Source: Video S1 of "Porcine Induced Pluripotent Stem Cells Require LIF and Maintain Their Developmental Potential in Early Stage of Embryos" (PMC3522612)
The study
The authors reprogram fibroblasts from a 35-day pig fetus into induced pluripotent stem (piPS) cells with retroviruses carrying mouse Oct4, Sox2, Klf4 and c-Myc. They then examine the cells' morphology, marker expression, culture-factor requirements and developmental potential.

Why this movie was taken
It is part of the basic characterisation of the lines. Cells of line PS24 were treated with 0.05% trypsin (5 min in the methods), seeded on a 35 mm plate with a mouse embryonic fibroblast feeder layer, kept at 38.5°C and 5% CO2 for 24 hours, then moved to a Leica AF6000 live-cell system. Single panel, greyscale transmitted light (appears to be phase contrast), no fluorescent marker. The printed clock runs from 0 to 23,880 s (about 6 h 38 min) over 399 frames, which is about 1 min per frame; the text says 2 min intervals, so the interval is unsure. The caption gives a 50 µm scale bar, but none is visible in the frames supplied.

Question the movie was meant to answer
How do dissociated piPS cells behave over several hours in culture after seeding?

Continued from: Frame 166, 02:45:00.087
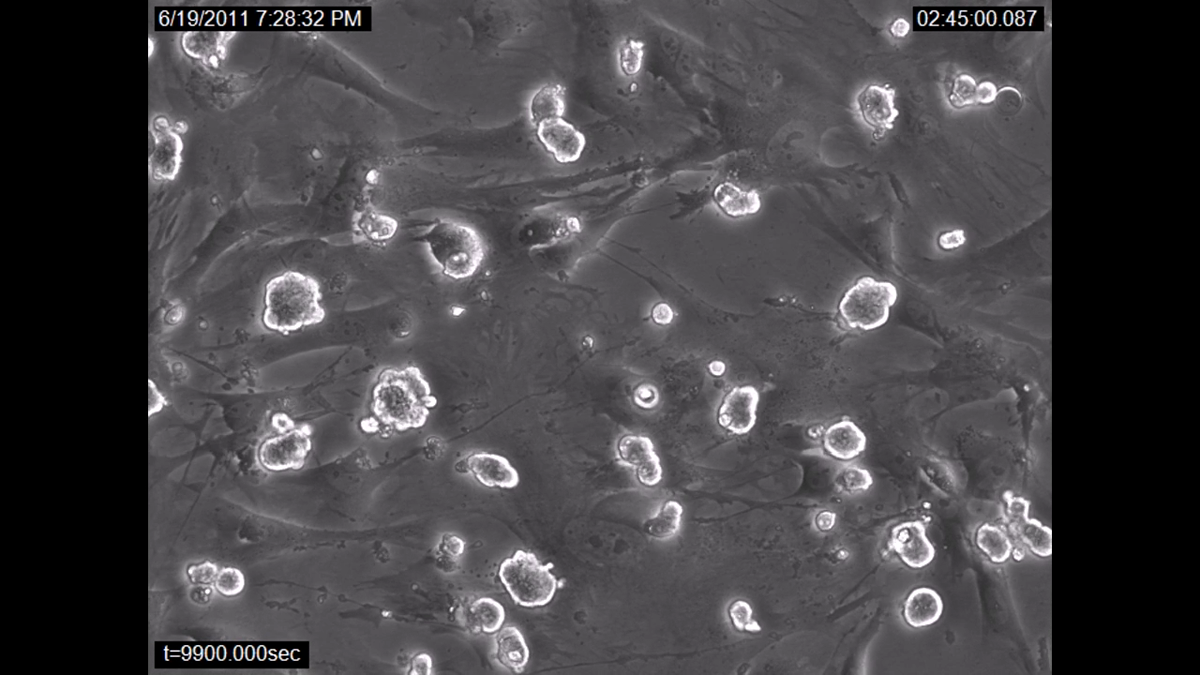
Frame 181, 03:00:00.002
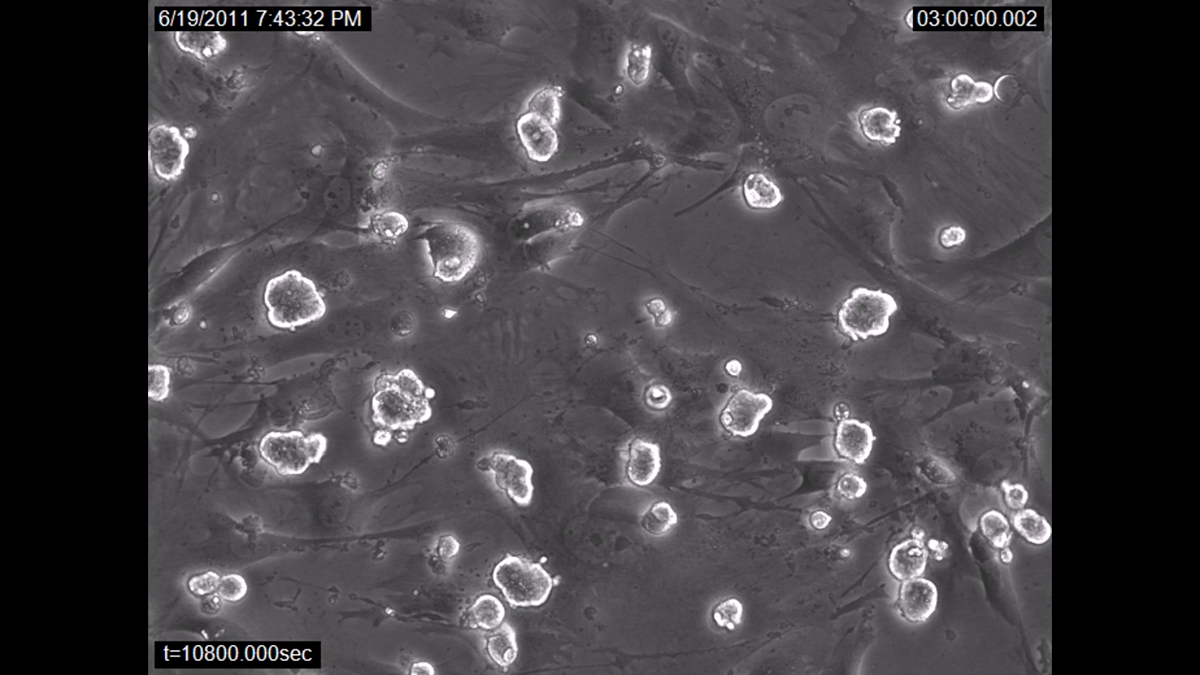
The piPS cells keep converting contacts into compact groups, and a central single probably divides. It rounded into a smooth sphere well before, stays spherical through 2:52, elongates at 2:53, is cleft at 2:54 and is two similar-sized rounded bodies by 2:55, still paired at 3:00. This repeats the course of the division seen at right an hour earlier; the halves differ in refractility, so a large bleb or fragmentation cannot be fully excluded.

The two singles that met below the centre lose their notch by about 2:55 and form a smooth oval, roughly 25 minutes after first touching. At left, a small round body is absorbed into the group below it by about 2:52. At lower right, a group lengthens toward a large round body and meets it by about 2:55 while small bodies collect at its far end, probably blebs or shed cells.

The upper-central group rounds up and moves away from a thinning feeder process, while the pair above it shifts the opposite way, which argues for local traction rather than stage drift. The right-edge group loosens further into rounded bodies, and the large left cluster stays lobed.

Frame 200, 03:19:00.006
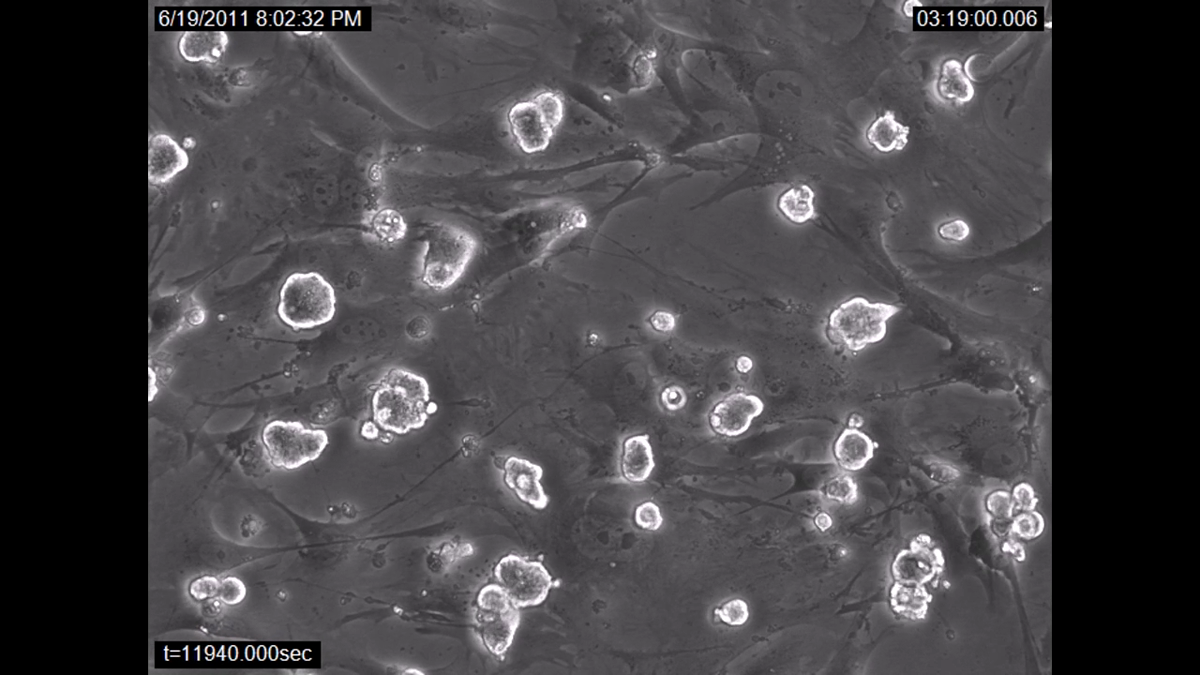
The piPS groups are mostly tightening, while one shows directional traction. The rounded group at right pushes out a lobe by about 3:10 that tapers to a point against the neighbouring feeder strand by 3:13 and stays there. It probably gripped the feeder or its matrix and is now stretched against it. The upper-central group moves about its own width to the end of the same strand, consistent with feeder pulling or crawling.

The central pair draws back into one round body by 3:05, as the right-hand daughters did; I read this as sisters re-adhering, though failed cytokinesis would look the same. Left of the lower-centre group, another round single elongates at 3:10, is two similar bodies by 3:12, and these touch again by 3:19: probably another division, with fragmentation the alternative.

At lower centre, a round body comes to touch both the group above and a paler one below by 3:09, linking all three. The three-lobed upper-right chain contracts into a pear shape, and the large left cluster draws in most of its lobes.

At lower right, the two groups fuse broadly by 3:06, but by 3:19 are pinched and ragged. The small cell near the top flattens and dims, by spreading or dying.

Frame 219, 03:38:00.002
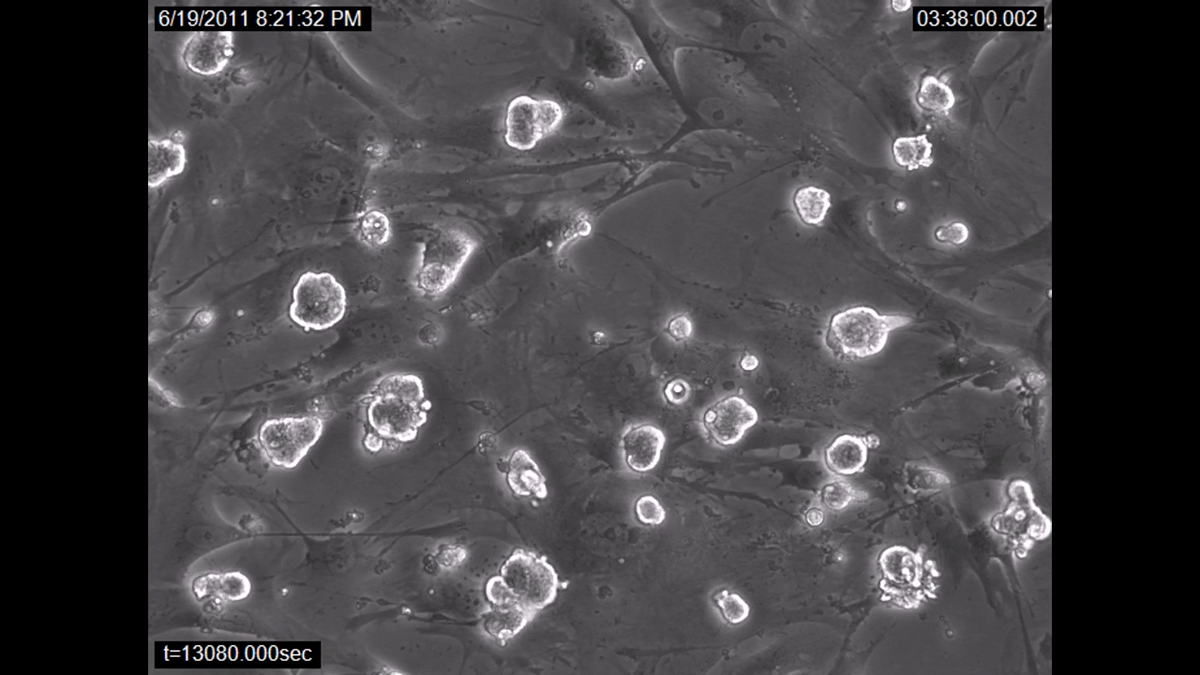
The piPS groups keep compacting, and the right-hand group is now both rounding and anchored. Its body loses its bulges and is nearly spherical by 3:38, while its pointed lobe stays extended and becomes narrower, flatter and less refractile. Probably one edge cell has adhered to the feeder or its matrix while cortical tension rounds the rest. The spike outlasts the thinning of the feeder strand beside it, so continued pulling by that strand is not required.

At lower centre, the three linked bodies widen their contacts into one mass, with the round member still distinct at its side and a flatter, paler member below. The right-edge group draws its separate round bodies into one irregular mass by about 3:32, so its loosening was reversible. The group below the centre shortens to a smooth oval.

At lower right the ragged pair does not recover: by 3:25 the lower member gives way to many small bodies clinging to a round survivor, most likely sustained blebbing or apoptosis. A small dim cell at upper right turns granular and shrinks to a bright remnant by 3:32, also suggesting death. Nearby, the ragged blebbing body and the pear-shaped group narrow their gap without touching.

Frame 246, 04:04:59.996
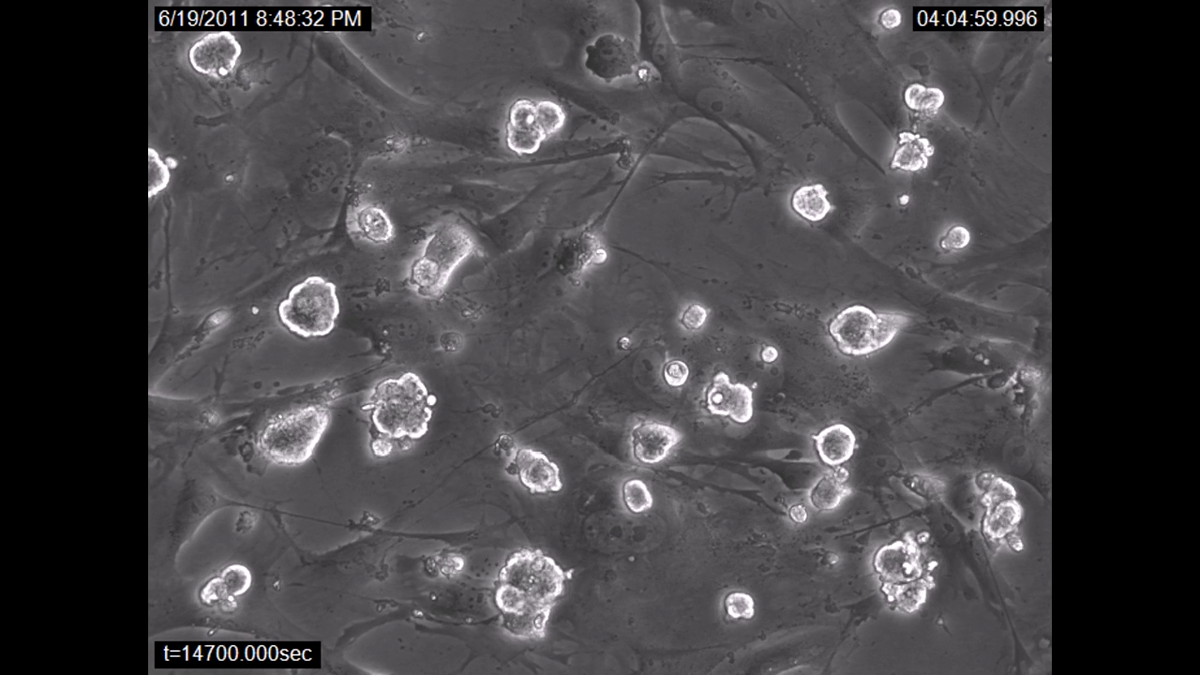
Some piPS groups are now shifting from rounding up to gripping the substrate. The clearest case is the group above and left of centre, which has lost most of its bright rim and lies as a broad, dim, thin-edged plaque with one rounded cell on top by 4:05. It has probably spread on matrix, although slipping beneath a feeder would also flatten it. The right-hand group's narrow spike widens into a flat, less refractile wedge by about 3:56 and persists, so its anchored edge is probably spreading too. The triangular left group lengthens and dims at its rim, and a central group draws to a blunt point from about 3:52.

Cell–cell contacts remain exchangeable. At right of centre, a round group carrying small satellites meets the dim cell below by 3:52, then parts from it, apparently leaving satellites on that cell.

Other groups loosen: the upper-central one resolves into three rounded lobes and the pear-shaped one into two, without clear evidence of division. The ragged lower-right group regains a granular lower mass, so I overstated that member's disintegration; blebbing or dying cells remain possible.

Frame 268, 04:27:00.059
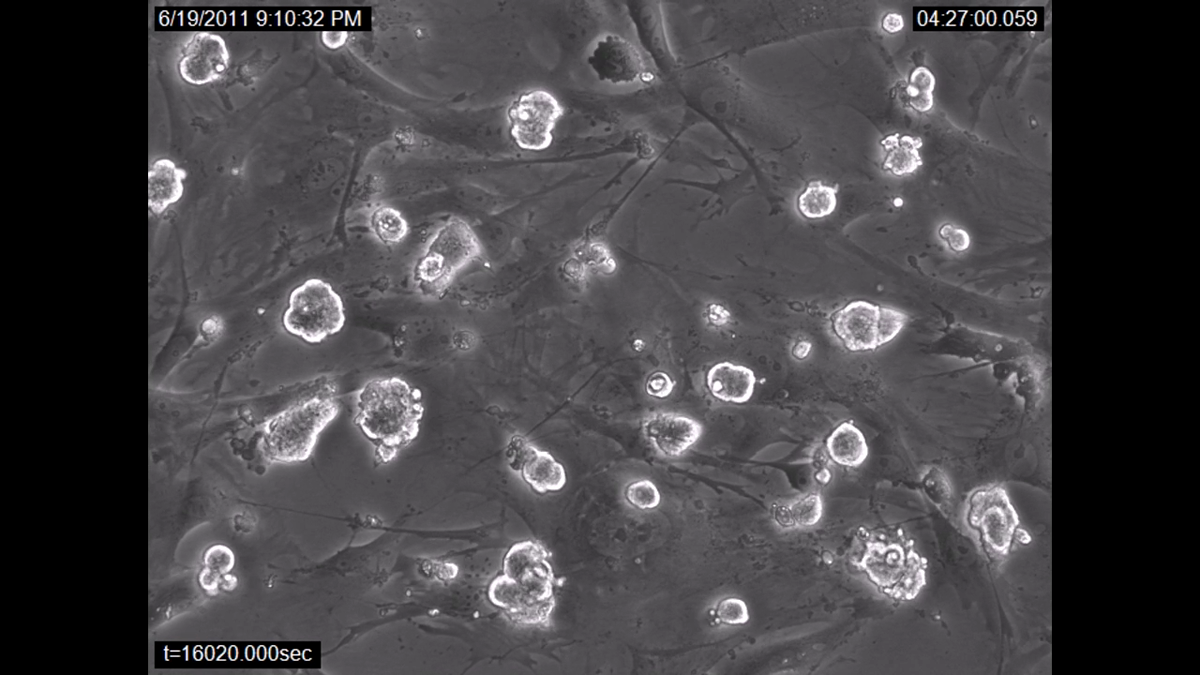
The piPS groups are now splitting between compaction and substrate attachment. The lobed group right of centre draws in its upper lobe by about 4:16 and becomes a smooth, broad oval, while the upper-central group's three lobes merge back into a shared outline, so its loosening was reversible. The anchored right-hand group keeps its flat wedge, now bounded by a clear edge against the thicker body. This suggests one spread edge cell still joined to its neighbours. The right-edge group also flattens, gaining a broad, less refractile margin from about 4:12, probably as matrix adhesion overcomes cortical tension.

Below the round group, the dim cell shifts its contacts: its link upward stretches and parts between 4:20 and 4:27 as it joins the small cell beside it, leaving a satellite between.

The central body formed by the 2:53–2:55 division breaks into bright lobes from about 4:08 without recovering, suggesting apoptosis or persistent blebbing. In dissociated human embryonic stem cells, many daughters also die after their first division (PMC4110749). The lower-right ragged group broadens and sprouts peripheral beads; its round member loses its smooth outline, so damage or blebbing may involve both halves.

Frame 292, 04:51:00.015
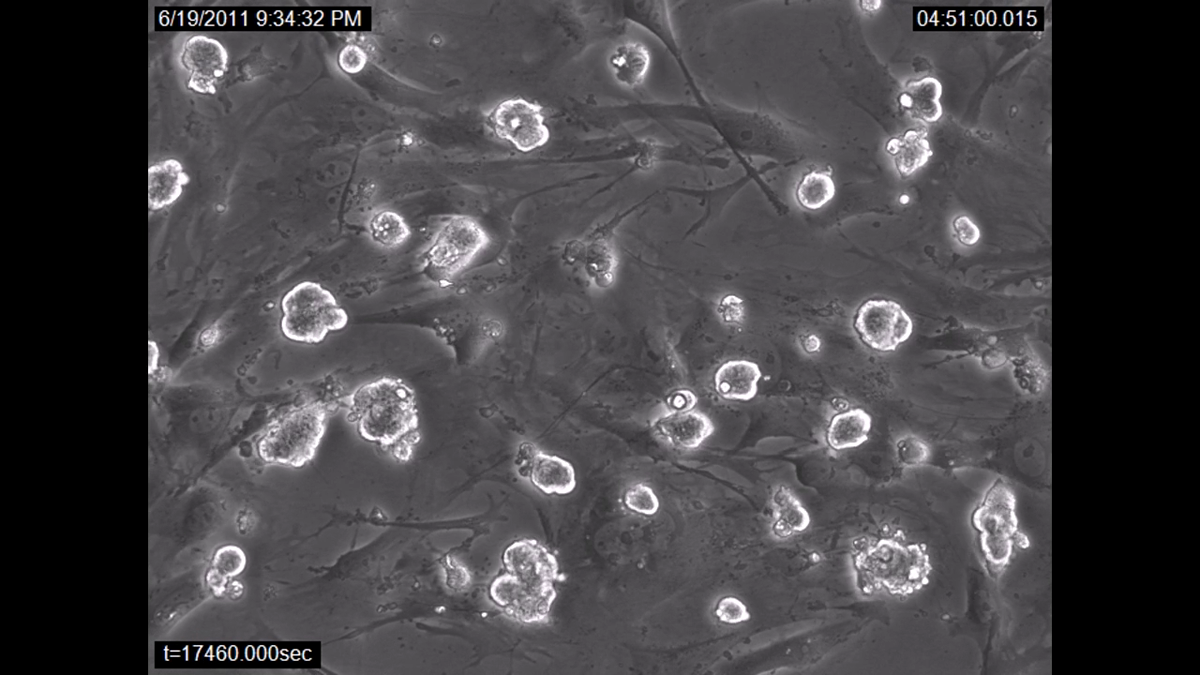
Several piPS groups give up their footholds and round again, while one stays spread. The right-hand group keeps its flat wedge until about 4:31, then pulls it into a rounded cap by 4:35 and is nearly spherical by 4:51. The right-edge group also loses its flat margin, narrowing into a lobed chain as the adjacent elongated feeder or process withdraws. My earlier reading of progressive spreading in these groups was too strong: cortical tension, lost matrix adhesion or a moving feeder can reverse it. A dark, granular spread cell near the top likewise stays flat until about 4:43, then contracts and becomes refractile. The plaque above and left of centre does not follow them; it remains broad and dim, so its attachment is more durable.

Cell–cell contact still grows: the triangular left group shortens yet bridges to the large cluster beside it, while a central round single docks on the group below by about 4:39, keeping its own outline. The satellites between the round group and the dim cell end up shared between the two by about 4:43. The ragged lower-right group remains beaded, with no recovery.

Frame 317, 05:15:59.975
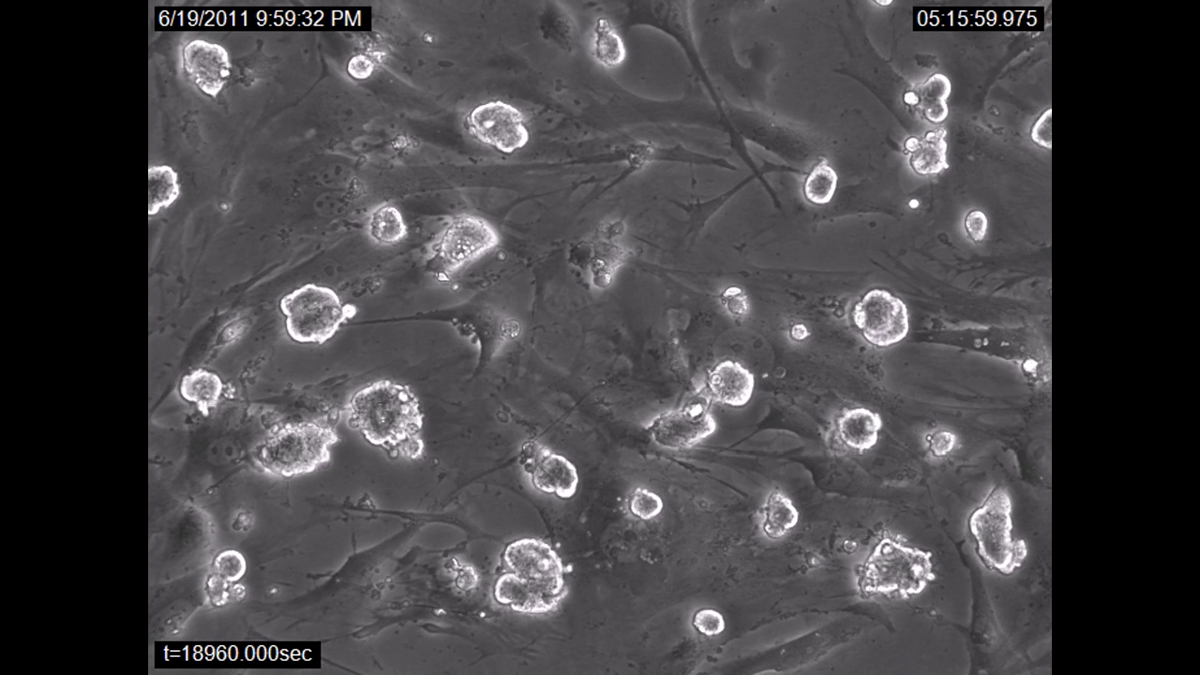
The piPS groups keep their cohesion overall, but one now seems to lose a member to death. On the smooth left-hand group, the cell forming its side lobe, beside the tip of a thin feeder process, bulges out on a narrowing neck until 4:59. By 5:04 it is a separate, dim, ragged body, and by 5:08 only small bright pieces remain, one still attached at 5:16. That speed suggests extrusion followed by apoptosis or lysis; its neighbours close into a rounded outline, so their adhesion survives.

Below, a group at the left edge glides just over its own width inward from about 4:55 to 5:03, at up to a quarter of its diameter per minute, then stops. A smooth glide over minutes fits slow feeder contraction or crawling, not an elastic snap. The triangular group's bridge to the large cluster parts by about 5:10, so that contact was not secure.

In the centre, the docked single comes to link its host with the round group above by 5:04, then shrinks to a bright bead as the host flattens and the two groups come close. The right-edge chain fills its notches, compacting again.

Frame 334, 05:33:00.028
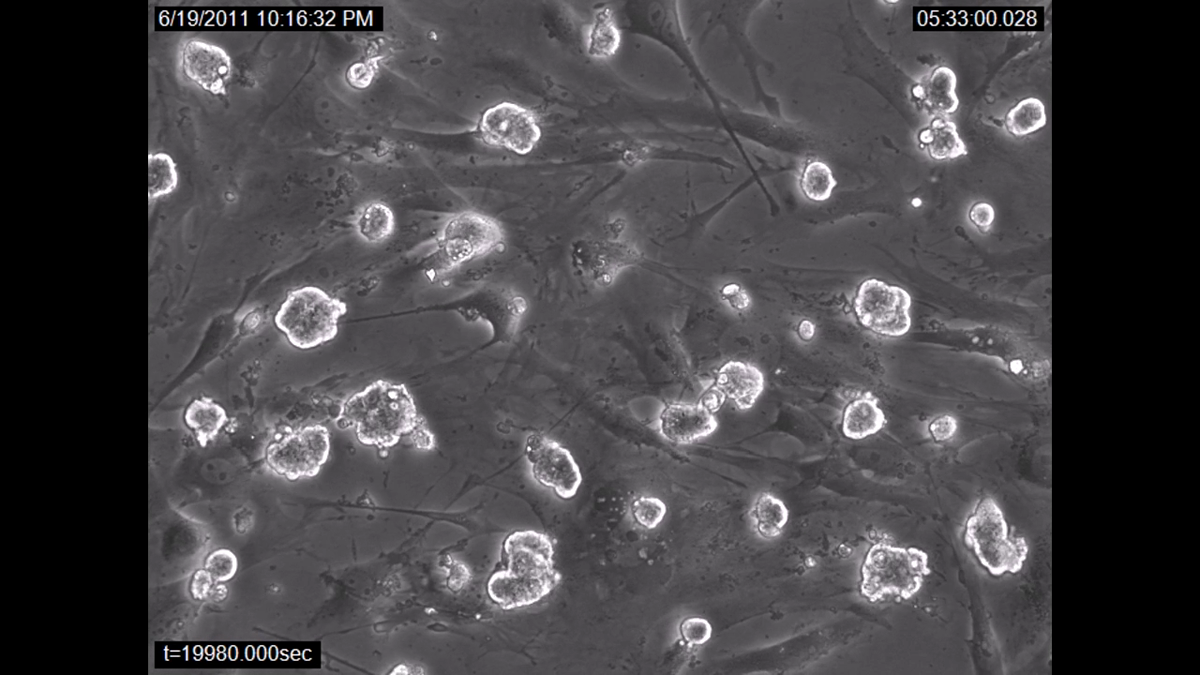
The piPS groups are mostly regaining tension and pulling in their free surfaces, even where I saw damage. The triangular left group, ragged at 5:16, contracts into a smooth, sharp-edged body by about 5:24 and holds it. The lower-right ragged group draws in most of its beads by about 5:27, so my "no recovery" was premature: much of the beading was probably reversible blebbing or loosely held cells.

In the centre, the bright bead reappears by about 5:22 as a small round cell joining the two groups, so its shrinkage did not mean loss. Its flattened host shortens and becomes refractile again, releasing another foothold. On the smooth left-hand group, the bright remnant is drawn into a pointed shoulder by 5:30; re-adhesion, or uptake of debris by neighbours, could do this.

Cohesion is uneven: the large left cluster keeps a ragged cell dangling from its lower side, the lower-centre group lengthens around a cleft, and the rounded right-hand group becomes lobed. These clefts give no clear evidence of division.

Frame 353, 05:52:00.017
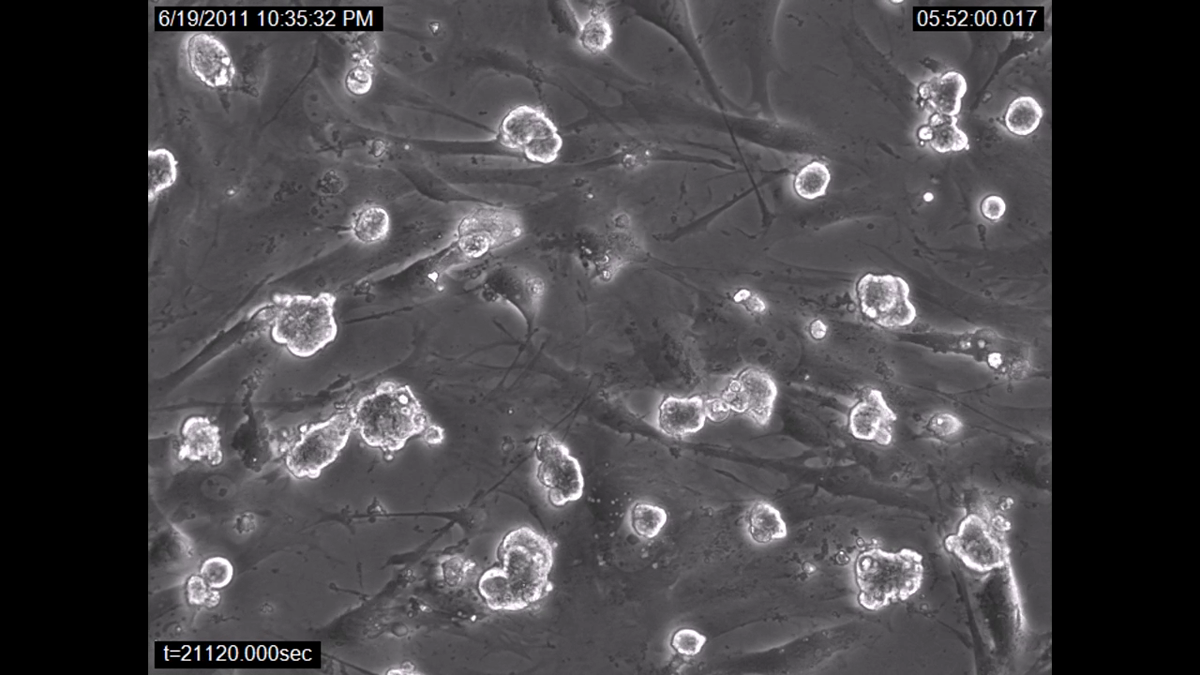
The piPS groups are again trading footholds for compactness, except for the plaque above and left of centre, which spreads further. From about 5:33 to 5:52 it extends a thin lamella on one side and a tapering process on the other, with rounded granular cells on top, so at least some of its cells keep firm hold of the substrate or feeders.

The chain at lower right instead shortens into a blocky body between about 5:36 and 5:46 as a feeder beside it narrows and gains a bright edge, probably thickening as it contracts. A flat, faint margin stays above the group and small bodies lie beyond it, so retraction may have left adherent cells or debris behind. On the left, the thin feeder process touching the smooth group is gone by 5:52, and that group now carries several lobes; lost tethering or blebbing could explain this.

Other contacts grow. The triangular left group lengthens and bridges to the large cluster again by about 5:49, and the two lobed upper-right bodies now appear to touch. In the centre, the lower group becomes compact while its upper partner draws to a point and dims, still linked by small cells. At right, a dim single also flattens to a point, suggesting spreading, while the neighbouring round group turns knobbly. No clear division is seen.

